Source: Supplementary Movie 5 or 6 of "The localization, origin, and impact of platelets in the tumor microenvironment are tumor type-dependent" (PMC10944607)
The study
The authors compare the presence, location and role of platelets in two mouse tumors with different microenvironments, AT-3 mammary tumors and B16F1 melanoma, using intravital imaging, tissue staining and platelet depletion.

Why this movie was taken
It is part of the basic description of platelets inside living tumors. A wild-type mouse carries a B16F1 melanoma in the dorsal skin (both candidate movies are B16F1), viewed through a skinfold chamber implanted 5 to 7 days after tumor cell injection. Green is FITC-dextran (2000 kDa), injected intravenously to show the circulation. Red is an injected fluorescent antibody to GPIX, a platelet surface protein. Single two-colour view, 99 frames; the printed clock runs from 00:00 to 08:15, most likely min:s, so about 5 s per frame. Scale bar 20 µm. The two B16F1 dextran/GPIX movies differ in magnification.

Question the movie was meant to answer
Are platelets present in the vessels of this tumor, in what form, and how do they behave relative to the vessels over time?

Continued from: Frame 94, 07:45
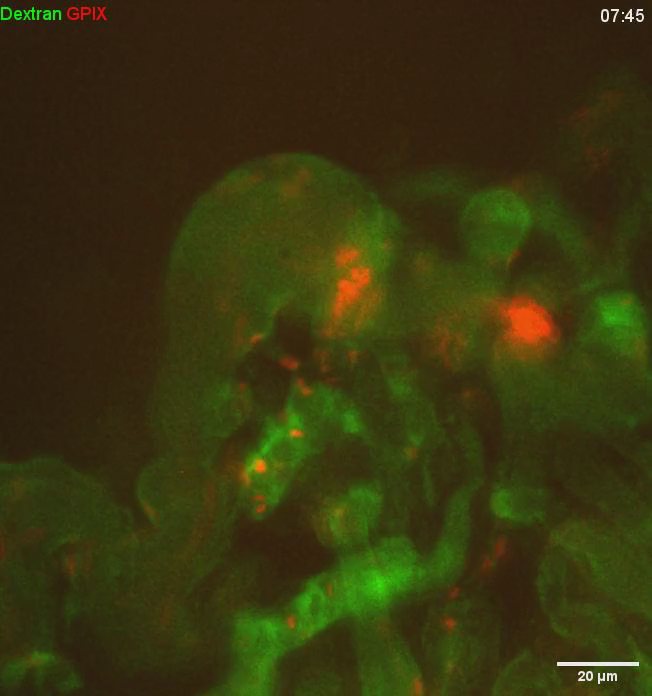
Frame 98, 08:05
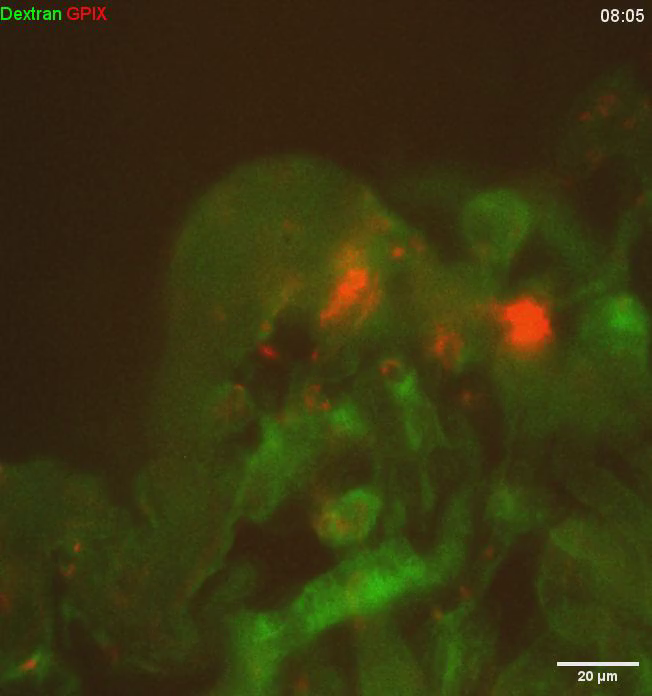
Platelets clear from one branch while others wait in its neighbours. The burst in the looped vessel has mostly left by 07:50, so those platelets were in transit, though one small deposit at its upper end stays near the same place from 07:55 to 08:05.

In and beside the narrow vessel below the right mass, two elongated GPIX bodies and two specks below them hold their arrangement from 07:45 to 07:55. The elongated pair lies in a dextran-poor strip, which could be a poorly perfused capillary where platelets stall rather than actively adhere. The pair is gone by 08:00, as focus changes, so release is unproven.

At the tip of a narrow vessel below the arch, GPIX-positive platelets form a curve at 08:00 and a ring about 5 µm wide at 08:05, perhaps lining a small lumen. The deposit below the middle mesh is clearer again, so my doubt at 07:45 was probably due to defocus. The left mass looks more strand-like and the middle mesh more compact, but all three persist without visible shedding.

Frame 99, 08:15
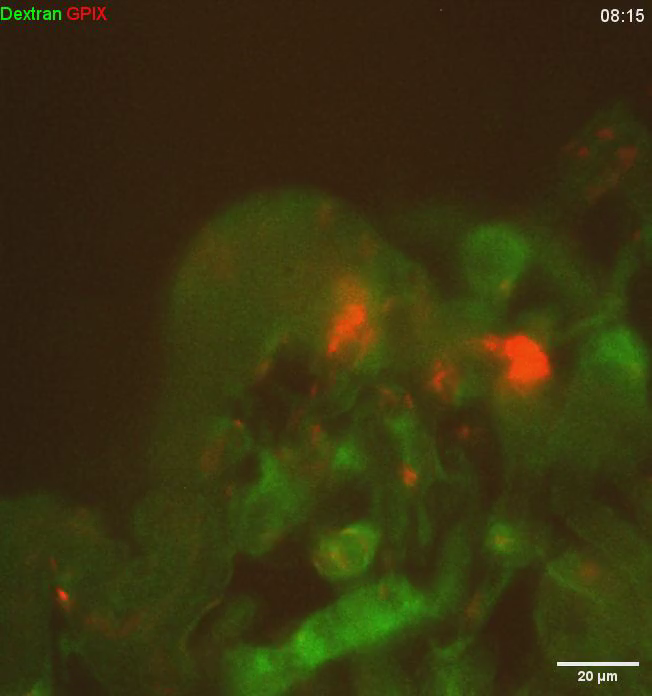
The tumor's platelets end the movie much as they began it, with large deposits anchored and smaller ones turning over. The tissue shifts by about 9 µm and all three masses move with the neighbouring vessels. The right mass again shows an extension on one side, probably its known fringe as the plane changes rather than late recruitment. The middle mass, though, is clearly fainter than in the most similar plane about seven minutes earlier, while the other two are not. It may have lost platelets, but an imperfect match in depth could also explain this. The small deposit below it also moves with the tissue, further supporting lasting adhesion.

The ring at the narrow vessel's tip has opened into two faint pieces, so a stable platelet lining is less likely. A body about 4–5 µm long now lies further along that vessel: perhaps a small clump passing through, but its origin is unseen. In the outlying branch beyond the right mass, two specks keep their places while others around them change, which suggests adhesion there more than stalled flow.

Over eight minutes, then, this melanoma holds single platelets, small wall deposits and persistent aggregate-like masses, without proven growth or shedding. Whether every mass is intravascular remains unresolved.

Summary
This melanoma is fed by irregular vessels, including an arch about 20 µm wide along its limb and narrower looped and winding branches. Most platelets are single, carried by plasma and changing position at nearly every 5-second step, often near walls. Their numbers in the winding and looped vessels vary about as random arrivals would; only one group, in the vertical vessel at 03:00, clearly stands out. One much larger body, about 17 by 6–7 µm, crosses a wide vessel at 00:05, probably a circulating aggregate. Some platelets stop at walls for seconds to tens of seconds (arch's lower end, 05:30–05:45; descending limb, 06:50–07:25), as expected if von Willebrand factor or exposed matrix catches them. Others hold longer: the looped vessel's edge (about 02:15–04:40), the arch's inner curve (03:50–05:15), and two near the middle and right masses that reappear whenever their plane returns (01:20–03:40). Three large GPIX masses persist from 00:00 to 08:15. The tissue drifts by nearly 60 µm overall, yet they travel with it, so they are anchored to vessel or tissue. In similar planes the left and right masses show no clear growth or loss; the middle one is roughly a third to a half fainter at the end.

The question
The movie answers this partly. It clearly shows platelets in perfused vessels: specks about 2 µm across lie inside dextran-outlined lumens at 01:45 and 04:50. It also shows their forms and behaviour, namely passing singles, brief and longer wall deposits, a probable passing aggregate and lasting aggregate-like masses. Persistence of the masses is clear from 00:00, 01:45, 04:50, 06:45 and 08:15. Less clear is where each mass sits. The left one overlies the arch's lumen, but strands of the middle mass lie beyond the dextran-lined margin (01:45, 04:50). In another movie of this study, GPIX masses of this kind fill B16F1 vessels and are described as occlusive microthrombi; in its tumor-free skin, no mass this size appeared in the time points I looked at. Changing focus prevents firm conclusions about growth, shedding or detachment, and 5-second sampling prevents measuring platelet speed. GPIX alone does not report platelet activation or fibrin.

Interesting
1. The middle mass's parallel strands repeatedly appear just outside the arch's margin (01:45, 04:50, 05:35), and the mass looks fainter late on. Platelets might fill an unperfused branch or lie outside the vessel, or phagocytes might hold the antibody. The position is fairly sure, the cause and the fading are not. Repeated z-stacks with endothelial, macrophage and second platelet labels, plus a control antibody, would separate these.

2. The body at 00:05 has about four times the area of any other passing GPIX-positive body outside the masses. It could be an aggregate shed upstream, or platelets on a leukocyte. That it is more than one platelet is fairly sure; its origin is unknown and it is one event. Faster imaging at fixed depth, with a leukocyte label, would test it. The ordinary traffic gives little sign of unstable flow; in other mouse tumors, red cell flux changed over minutes, with reversed changes lasting 6 to 45 (PMC2033835), so longer recording would be needed.

3. The inner wall of the arch's descending limb holds platelets repeatedly (04:15–04:40, 05:10–05:40, 06:50–07:25), within about 10 µm. The lower-end specks of 05:30–05:45 lie about 30 µm away. Disturbed flow or locally activated endothelium could make this a capture site. Confidence is low to moderate, as it is one vessel. Staining von Willebrand factor and collagen, mapping wall shear, and blocking GPIbα would test it.

